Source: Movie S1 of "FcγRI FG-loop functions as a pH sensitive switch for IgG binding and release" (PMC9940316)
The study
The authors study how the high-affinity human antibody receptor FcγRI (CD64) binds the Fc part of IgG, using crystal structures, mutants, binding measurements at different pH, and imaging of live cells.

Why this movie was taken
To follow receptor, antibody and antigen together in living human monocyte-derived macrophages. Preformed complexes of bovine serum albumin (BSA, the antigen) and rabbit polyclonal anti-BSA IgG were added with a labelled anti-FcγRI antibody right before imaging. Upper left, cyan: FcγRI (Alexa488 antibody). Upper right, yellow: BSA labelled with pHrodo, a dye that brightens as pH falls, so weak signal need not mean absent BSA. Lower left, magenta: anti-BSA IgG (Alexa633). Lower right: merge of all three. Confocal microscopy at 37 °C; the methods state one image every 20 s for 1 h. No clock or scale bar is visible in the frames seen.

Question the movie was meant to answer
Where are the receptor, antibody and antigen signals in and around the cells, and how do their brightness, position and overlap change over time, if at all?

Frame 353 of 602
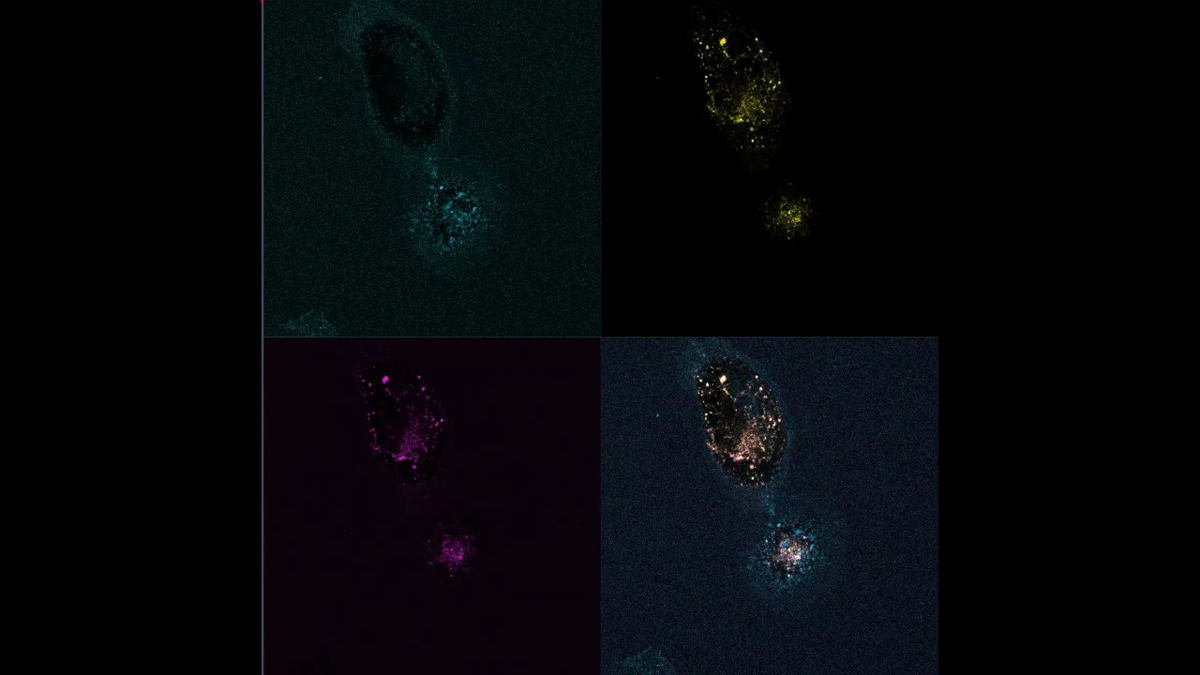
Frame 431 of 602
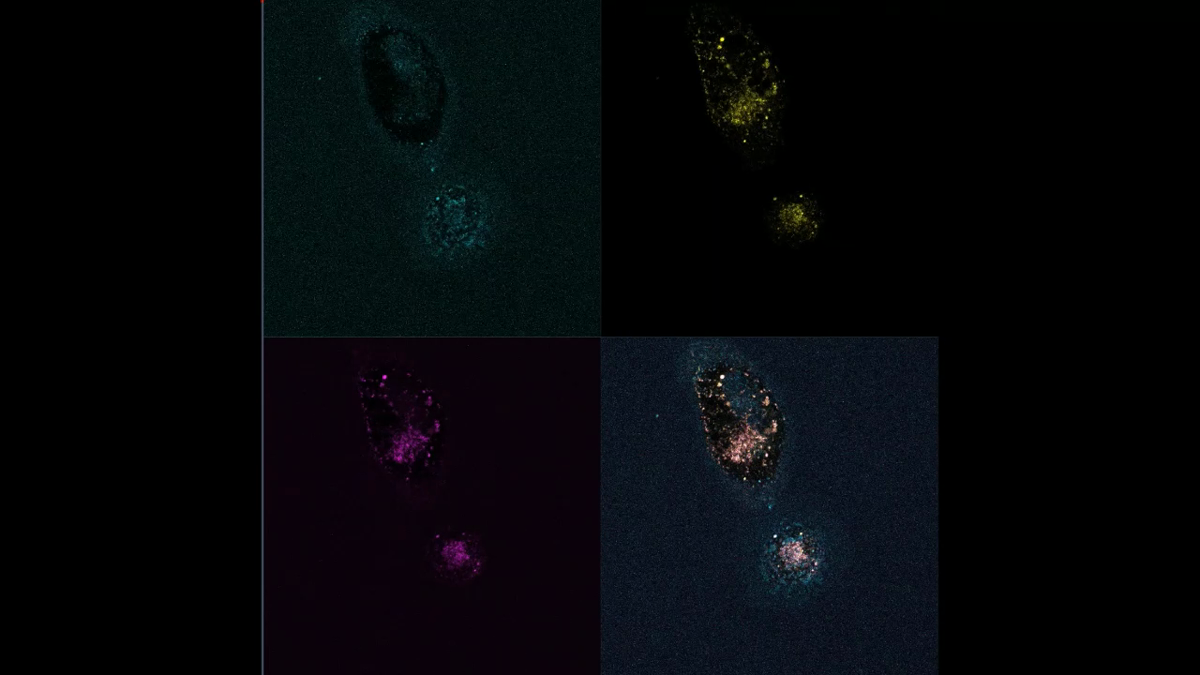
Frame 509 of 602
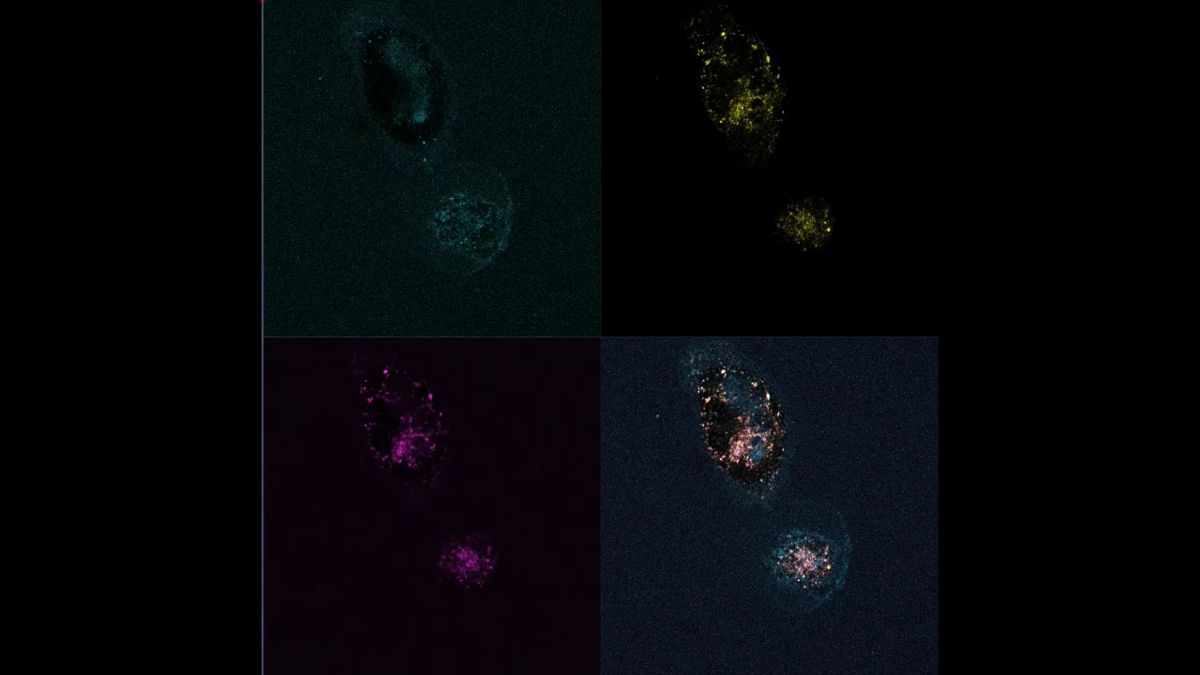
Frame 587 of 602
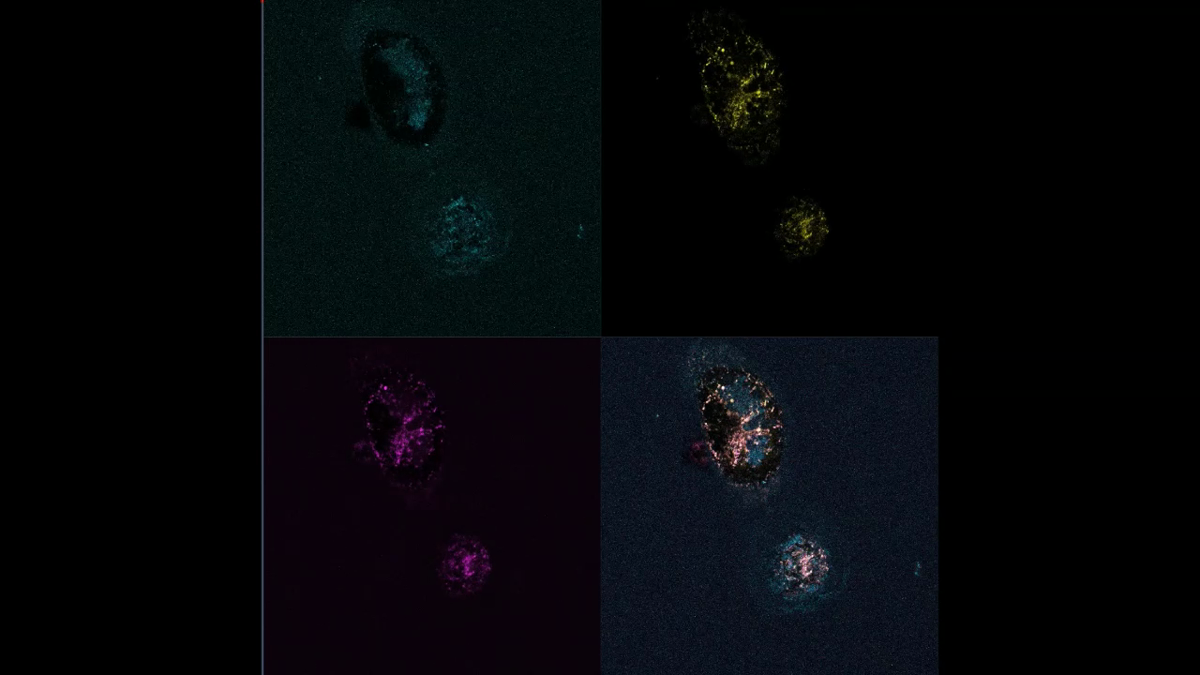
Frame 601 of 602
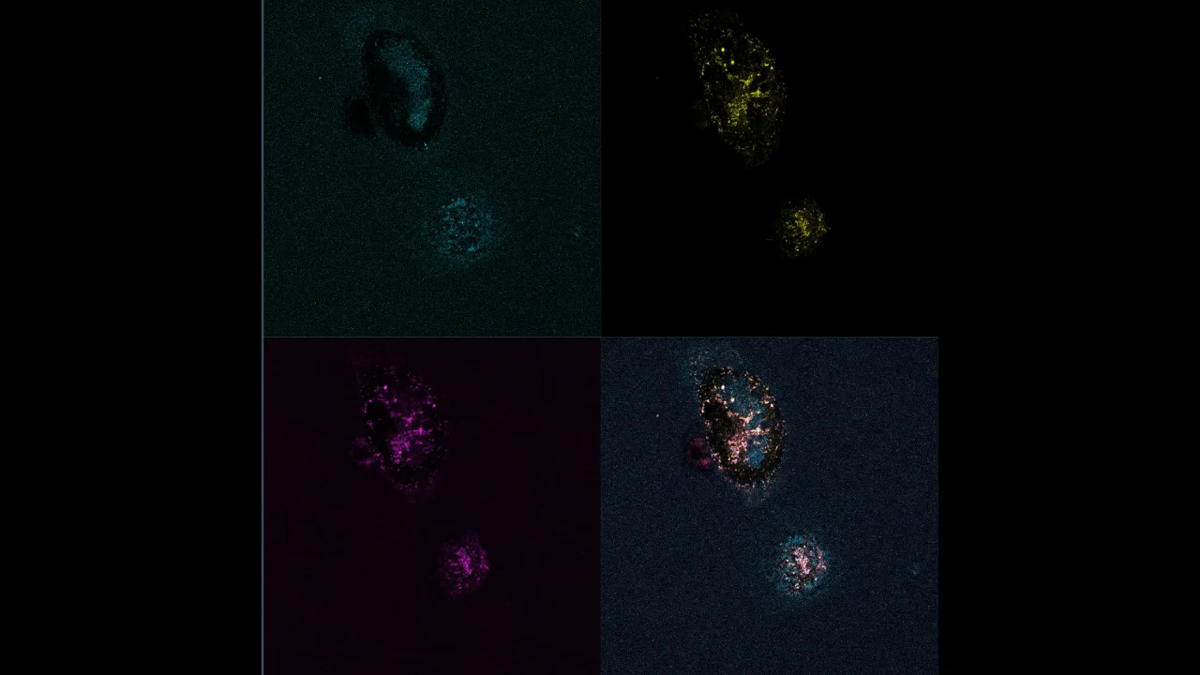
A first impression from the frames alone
Large FcγRI-bright, pHrodo-dark pockets open inside the cell body late in the movie. Seen: diffuse FcγRI signal builds in a cargo-poor area from about 371, then rounded pockets open inside the BSA-IgG patch (463 onward), reach about three times the medium's level by the earlier measurement, spread and persist. BSA cargo outlines them. Established: human macrophages can hold deep, surface-connected internal plasma-membrane compartments, and also large macropinocytic vacuoles. Inference: these may be such compartments or receptor-bearing vacuoles; free antibody alone should not exceed the medium. Folded dorsal or ventral membrane entering the focal plane would look similar. Their appearance after vesicular FcγRI has faded raises the possibility that receptor is rerouted there, but this is only a time order.

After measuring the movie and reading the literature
Receptor-bright, non-acid pockets form late inside one macrophage
About 40 to 50 minutes after antibody-antigen complexes were added, one of two filmed human macrophages built up internal areas bright for the antibody receptor label, which also carry some IgG signal but little of the acid-sensing antigen signal found around them.

No z-stack, membrane dye or fluid tracer exists for this movie, so the identity of the structure cannot be tested. What can be tested is whether it is there, and it is, in one of two cells.

A macrophage that takes up antibody-antigen complexes is expected to acidify its vesicles and part receptor from cargo. In the larger cell something more happens late. From about 40 min a cargo-poor area fills with FcγRI label, and from about 49 min a rounded pocket inside the cargo patch climbs to about 3.5 times the medium and stays. The acid-sensing BSA signal there falls from 34 to about 5, and by image 196 the two signals avoid each other more than any shifted control, though not yet at image 150. The first reader's frames are right. Its 'spread' needs narrowing: receptor signal keeps growing, but the strictly BSA-dark area stops at about image 170 and then shrinks.

Medium was flat, a debris spot stayed sharp, and no splice occurs at onset. The rim and nucleus-like area stayed dark, against a leaky cell.

The reader missed the IgG channel. Matched for depth and distance to bright cargo, receptor-gaining pixels ended with more IgG than dark ones in 14 of 14 overlapping comparisons. Yet within the low pocket IgG fell from 37 to 24 as cargo cleared, remaining about twice the medium. I infer a near-neutral space with receptor and some IgG; out-of-focus light could contribute.

Is it internal? The surroundings of the cell body read at most about 1.5 times medium late, well under the low pocket, so a flat sheet is unlikely. But the upper area reaches only 1.9, and the surrounding ring, which borders the neighbour contact, briefly reached 2.6, so wrinkled or receptor-dense surface remains a serious rival, as does concentrated fluid in vacuoles. Rerouting of vesicular receptor is only a time order.

The second cell has receptor-bright interior at all times without a late rise. The no-antibody control cell shows none, but one cell, probably in another plane, cannot establish cause.

The paper pictures an early version, a cyan-only patch at 45 min in Fig 7A, without comment in the passages read. Its overlap curves carry no position, and Fig 8 shows only release. The nearest paper opened describes plasma-membrane-connected compartments in uninfected human macrophages; others show non-acid, transiently connected and particle-induced ones. What is left as new is FcγRI with IgG in such a space, enlarging within an hour, in one cell: a possible new case of a known kind.

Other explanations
1. Upper or lower surface, wrinkled or receptor-dense, entering the plane as the cell rounds: ~0.30. For: shape change; IgG and FcγRI together as on surface; the second cell's interior signal looks like this; surface can reach 2.6 x at its brightest. Against: steady debris focus; round BSA-free hole matches the low pocket.
2. Concentrated fluid in macropinocytic vacuoles: ~0.13. For: vacuole-like pHrodo-dark holes; shrinking vacuoles can exceed medium, so the reader's 'free antibody should not exceed the medium' is not absolute. Against: FcγRI label enriched 3.4-3.6 x but IgG only ~2 x (offset unknown).
3. Recycling or Golgi-type pool of receptor freed from ligand: ~0.06. For: time order; IgG falls in the low pocket. Against: IgG still above dark pixels; large area; no tracing.
4. Autofluorescence or light damage: ~0.02. Against: absent in Movie S2 (laser settings unknown); far-red is also raised while pHrodo is low.
5. Leaky cell: ~0.01. Against: rim and nucleus-like area stay dark.

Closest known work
Nearest: PMC3751737 (opened by passages): uninfected human monocyte-derived macrophages hold plasma-membrane-connected internal compartments of interconnected vacuoles, stable over ~1 h. Same cell type; differs in membrane dyes/PH-GFP, 14-day cells, no FcγRI or immune complex, no growth within the hour.
PMC3726685 (opened): HIV-containing compartments of macrophages, described as not acidified, about a third open to small dextran, connections can be transient. Needs infection.
PMC3843813 (opened): particle agglomerates induce a surface-connected labyrinth in human macrophages (1-2 h incubations). Different cargo, no Fc receptor.
PMC4813320 (abstract only): acidic extracellular lysosomal synapse, aggregated LDL. PMC4166898 (abstract only): review of Fc receptor trafficking.
Left as new, if real: FcγRI label and IgG in such a pHrodo-poor space, growing within an hour of immune complex, in one cell. Six searches found no report; they match titles and abstracts only.

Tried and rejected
Rejected as causes: repeated or spliced frames, gross focus drift, medium change, bleed-through from pHrodo.
Went against the reading: shift control not significant at image 150 (0.58 of shifts at or below; 0.04, 0.01, 0.00 later); second cell has no late rise and meets the threshold throughout, so the threshold alone is not specific; IgG fell in the low pocket; the pHrodo-dark contiguous area shrank after image 170; whole-cell FcγRI-IgG r is only 0.15-0.23 late.
Not relied on: cargo-free FcγRI-IgG r of 0.74-0.78, since it is 0.92 early from medium alone. My earlier lamella mean mixed medium and membrane; replaced by percentiles. One Movie S2 script failed partway and was redone.

